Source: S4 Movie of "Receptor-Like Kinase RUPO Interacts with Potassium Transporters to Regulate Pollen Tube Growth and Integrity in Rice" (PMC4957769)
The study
The authors examine RUPO, a member of the CrRLK1L family of plant receptor-like kinases, and test what it does in rice pollen using mutants, protein localisation and interaction assays.

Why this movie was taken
It is part of the localisation work. Lily pollen was bombarded with a plasmid in which a ubiquitin promoter drives full-length RUPO fused to GFP, then grown in germination medium (about 6 h in the general protocol). The lily pollen tube is thus a transient expression host for the rice protein; no mutant or drug is involved. The single greyscale panel shows RUPO-GFP fluorescence (brighter means more signal), labelled as the shank region of the tube; a companion movie covers the tip. Imaging was by variable-angle TIRF microscopy, which favours signal near the coverslip (473 nm excitation and 100x oil objective are stated for the companion movie, presumably the same here). 100 frames; the printed clock runs 00:00 to 00:23, probably minutes:seconds, so about 0.23 s per frame. Scale bar 5 µm.

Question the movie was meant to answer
How is RUPO-GFP distributed in the shank region of the pollen tube, and does this change over time?

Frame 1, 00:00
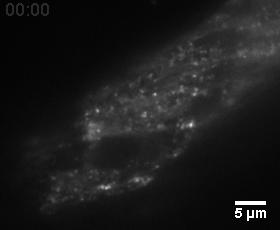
The lily pollen tube is a tip-growing cell that here makes a foreign protein, the rice receptor kinase RUPO fused to GFP. Kinases of the CrRLK1L family typically span the plasma membrane, with a malectin-like region facing the wall and a kinase in the cytoplasm, and several relatives help tubes keep their wall intact as they extend. Such a protein is expected to be made at the ER, pass through the Golgi and travel in vesicles. In lily tubes, myosins carry organelles along actin cables through the shank, forward near the cortex and back through the centre. The movie asks whether RUPO in the shank sits still in the membrane or moves with this traffic.

At the start, RUPO-GFP is concentrated in many separate puncta, near or below half a micrometre, over a weaker diffuse signal, rather than forming an even sheet. These are probably vesicles, Golgi or endosomes, or else membrane clusters; one frame cannot separate these. Brighter groups lie along one flank, where several carriers may have gathered. The signal-poor areas several micrometres long may be vacuoles or large organelles excluding the carriers, or cortex lying beyond the shallow illumination. Strong ubiquitin-driven expression could also add to the internal pool.

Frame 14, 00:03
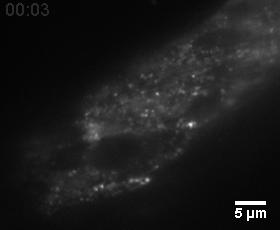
Most RUPO-GFP carriers here are held in place or shift only locally, rather than being swept along the shank. Several bright puncta in the central cortex keep their positions within about half a micrometre over 3 s. In other lily tubes, organelles streaming at a micrometre or more per second would have gone several micrometres. Many of these puncta are therefore probably tethered at the cortex or sitting in the plasma membrane, so streaming does not dominate this layer.

A minority are livelier. Near the tube's upper side, one carrier travels about 2.3 µm in 1.6 s, toward the far stretch of tube beyond the central cortex, and dims as it goes. At about 1.4 µm/s this is within the streaming range, so directed transport, probably by myosin on actin, reaches the cortex as well. On the lower flank, one group drifts about a micrometre and separates into distinct puncta, while its neighbour tightens into a row with a bright end, as if carriers were rearranging along a track. The signal-poor areas barely change, so whatever creates them is stable on this timescale.

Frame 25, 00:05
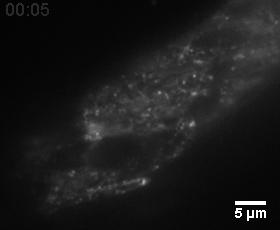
Along the flank, RUPO-GFP carriers rearrange into lines while most of the central cortex stays put. The compact row passes through a hooked, then multi-spot arrangement over about a second. By 00:05 it has thinned into one or two fine strands, running back several micrometres to the neighbouring group and ending in a bright spot. This suits carriers spreading along a shared linear track, probably an actin bundle, with the bright end as a place where they stall or turn. An ER strand or tubular endosome could look similar, and actin is not labelled here.

In the central cortex, one bright punctum stays within about 0.2 µm and another creeps only about 0.4 µm in 2 s, supporting tethering or membrane residence. Nearby, a new punctum appears while a small cluster dims, so some carriers probably enter and leave the illuminated layer. The brightest spot near the flank also loses intensity in place; because neighbours hold theirs, uniform bleaching is unlikely to explain it. Its carriers may be dispersing or sinking deeper.

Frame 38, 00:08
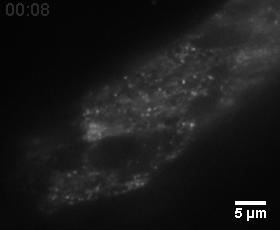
RUPO-GFP carriers leave the flank strand partly by running along the flank, while many in the central cortex stay anchored. The strand breaks into separate puncta during the first second or so. One punctum from its near part then travels about 3.5 µm in 2.3 s along the flank, away from the bright end, and slows over the last second. At about 1.5 µm/s this suits myosin-driven transport on an actin track, though the track is unlabelled. The bright end itself stays compact until about 00:07, then loosens into a dimmer cluster 2 to 3 µm across, so carriers are also rearranging locally or slipping into deeper cytoplasm.

At the neighbouring flank site, puncta briefly outline a ring about 2 µm wide beside a persistent bright spot, then the ring opens, perhaps as carriers pass around an organelle.

In the central cortex, one long-held punctum falls to about half its intensity just after 00:07 but remains detectable in place, while a nearby pair persists. Partial loss of cargo or a small retreat from the illuminated layer would explain that. The large signal-poor area keeps its outline, consistent with a vacuole or other stable structure.

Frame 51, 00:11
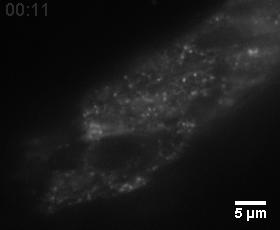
RUPO-GFP carriers now gather at a new site in the stretch of tube beyond the central cortex, past the smaller signal-poor area. A diffuse patch there gains a compact spot by 00:09, which brightens, creeps about 1 µm over 2 s and broadens into two lobes. At roughly 0.5 µm/s the spot itself is slower than typical lily streaming, so carriers are probably accumulating on a slow or intermittently pulled structure, though movement toward the coverslip would also brighten it. Meanwhile a faint streak in the upper cortex travels about 3.5 µm toward this site, at about 1.5 µm/s, so the gathering may be fed by directed transport; none of the streak is seen to arrive.

In the central cortex, the punctum that had dimmed creeps nearly 1 µm, brightens sharply near 00:10, then elongates and fades within about a second. Docking and fusion could do this, but so could overlapping carriers or a brief approach to the membrane. Nearby puncta hold within about 0.3 µm, so anchoring and turnover coexist.

At the former ring site, an arc returns at 00:09 and flattens into a dimmer row, while the dispersed lower-flank cluster tightens again by 00:10: gathering there is recurrent.

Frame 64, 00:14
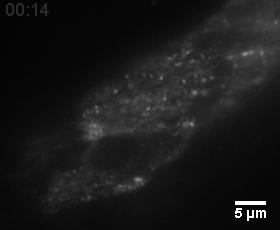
RUPO-GFP carriers at the site beyond the central cortex redistribute from a tight cluster into a line. The cluster, about 1.5 to 3 µm long at 00:11, draws out obliquely, about 25° from the tube axis, into a beaded row of roughly 5 to 6 µm by 00:14. One end advances slowly, about 1 µm in 2 s. Most of the lengthening comes at the end nearer the central cortex, which gains almost 3 µm within about half a second near 00:13 and then holds. So sudden a gain suggests a strand rising into the illuminated layer or already present and filling with carriers, more than carriers pulled outward from the cluster. An actin bundle loaded with carriers would fit; a tubular membrane could look the same.

At the nearby upper flank, an angled group collapses by 00:13 to one bright spot, then separates into short streaks, mostly lying at a similar oblique angle. One punctum leaves this group and heads steadily toward the strand at more than 1 µm/s, as if both lie along a common actin array.

Several central puncta hold within about 0.5 µm, so fast rearrangement coexists with anchoring. On the lower flank, one lobe of the cluster compacts into a bright spot while the other dims, suggesting carriers stalled there.

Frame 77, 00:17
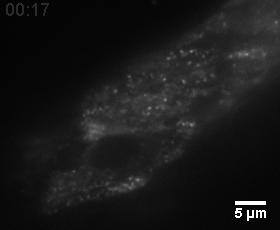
RUPO-GFP carriers run along a line that itself stays in place. The beaded row beyond the central cortex neither lengthens much further nor breaks up; it smooths into a nearly continuous strand. Near 00:16 a faint thread briefly joins its near end to the central cortex, that end then becomes the brightest point, and by 00:17 a bright spot has moved about 1.5 µm from there along the strand, at about 2 µm/s. Carriers thus probably enter from the cortex and run one way along a stable track, as myosin on actin would carry them, though a tubular membrane with moving swellings remains possible.

On the lower flank, the bright spot stays put while the rest of the cluster spreads into a granular band about 6 µm long. Farther along the same flank, a punctum travels about 3 µm at roughly 1 µm/s in the opposite sense to the strand's carriers. Neighbouring tracks on the tube's two sides may therefore have opposite polarity.

In the central cortex, a bright long-held punctum fades in place after 00:16, while neighbours hold within about 0.5 µm. That local loss supports reversible anchoring through fusion, dispersal or sinking. New puncta line the upper edge, probably carriers entering the illuminated layer.

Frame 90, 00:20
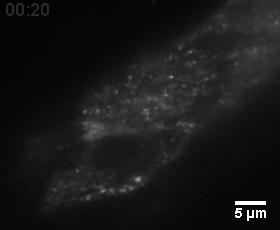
RUPO-GFP carriers leave one linear gathering while another sharpens elsewhere. The strand beyond the central cortex loses most of its signal within about 3 s. Its brightest stretch moves toward the far end before dimming, and only a faint thread remains on the same line. Carriers may have run off along the track, but none can be followed out, so the strand sinking out of the thin illuminated layer remains possible. At the lower flank, the granular band resolves after about 00:19 into a beaded line roughly 9 µm long. One end condenses into the brightest spot here, again suggesting carriers queuing along actin and stalling.

In the central cortex, one punctum brightens while creeping about 1 µm in a steady direction, far slower than streaming, so it is probably weakly tethered or intermittently pulled. A neighbour shifts nearly as far within the first second, dims, then holds still. The upper-edge row thins to fewer puncta, so local turnover continues within an otherwise stable cortex.

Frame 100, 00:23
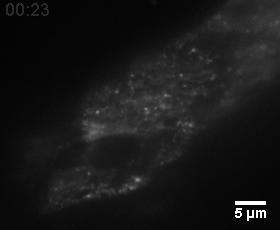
RUPO-GFP carriers end the movie much as they began, with anchored puncta beside others that are slowly rearranged. Several long-held central puncta stay within about 0.4 µm, whereas the bright creeping carrier goes another 1.5 µm or so along much the same path, at about 0.6 µm/s, dimming as it travels. Intermittent pulling along actin would explain this, with slow sinking out of the illuminated layer.

Just beyond it, puncta thin out and survivors form an arc around a signal-poor pocket about 4 to 5 µm across. A deeper organelle pressing carriers aside, or carriers moving out along cortical tracks, could do this. Faint parallel lines there by 00:23 hint at tracks.

The thread beyond the central cortex blurs into diffuse signal by 00:22, and its brightest part drifts another micrometre or so toward the far end while fading. Both run-off along the track and sinking therefore remain possible. On the lower flank, the bright end loosens and retightens in place while the beads partly blend, so this stall site outlasts its carriers' arrangement. Across 23 s, RUPO-GFP remains mainly punctate and most puncta stay anchored, while a minority of carriers run along tracks near the two flanks.

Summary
The lily pollen tube makes rice RUPO-GFP and presumably sends it through its secretory system. Near the cortex, the fusion protein appears mainly as puncta over a weaker diffuse signal, probably carriers, Golgi, endosomes or membrane clusters. Many central puncta stay within about 0.5 µm for seconds, suggesting tethering or membrane residence. Others fade, appear or creep, so anchoring is reversible.

The two sides are livelier. On the lower flank, puncta grouped at 00:00 form a line with a bright end by 00:05, loosen by about 00:08, tighten by 00:10 to 00:11, form a granular band by 00:17 and line up again by 00:20 to 00:23. At a separate site farther along the tube, a spot that appears by 00:09 becomes a beaded strand by 00:14 to 00:17, then fades by 00:22. A minority of carriers run at about 1 to 2 µm/s: those of the upper cortex head toward the distal strand, those of the lower flank go the opposite way. Myosin-driven movement along actin would explain this, but neither was labelled. Streaming does not sweep the central layer.

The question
In the shank, RUPO-GFP is distributed as many discrete puncta plus diffuse signal, with local accumulations and stable signal-poor areas. That overall pattern lasts from 00:00 to 00:23, while its details change: flank puncta line up (00:05, 00:23) and loosen between (about 00:08), and the distal strand forms (00:14 to 00:17) and disappears (00:23).

The movie answers the distribution and timing clearly for this one tube and shallow layer. It only partly answers where the protein resides, because no membrane or organelle marker separates plasma membrane from vesicles. Strong expression of a rice protein in lily may add internal signal. Speeds assume the clock shows seconds.

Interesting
1. The flank lines at 00:05 and 00:23 end in bright spots only about 1 µm apart, despite loosening between; from about 00:12 the spot is almost always there. This may mark a persistent actin end, turn or docking site. I am fairly sure of the recurrence, unsure of the cause. Co-imaging with Lifeact and applying low-dose latrunculin B would test it.

2. Carriers run in opposite senses on the tube's two sides, while puncta between show no net direction. In the usual reverse-fountain pattern of pollen tubes, cortical traffic would be expected to go forward all round, so some tracks here may have reversed polarity, or one line may belong to the return stream. The opposite motion is fairly clear, the reason a guess, and the tip's direction is not shown. Lifeact, z-stacks and a wider field including the tip would test it.

3. Some central puncta hold for many seconds and then dim in place while neighbours persist; one recovers about three seconds later, so dimming is not always fusion. They could be fusing, being internalised or moving slightly in depth. Selective loss is likely, the mechanism open. Clathrin and exocyst markers, a pH-sensitive tag facing the wall, and lifetime measurements beside an inert membrane protein would help.

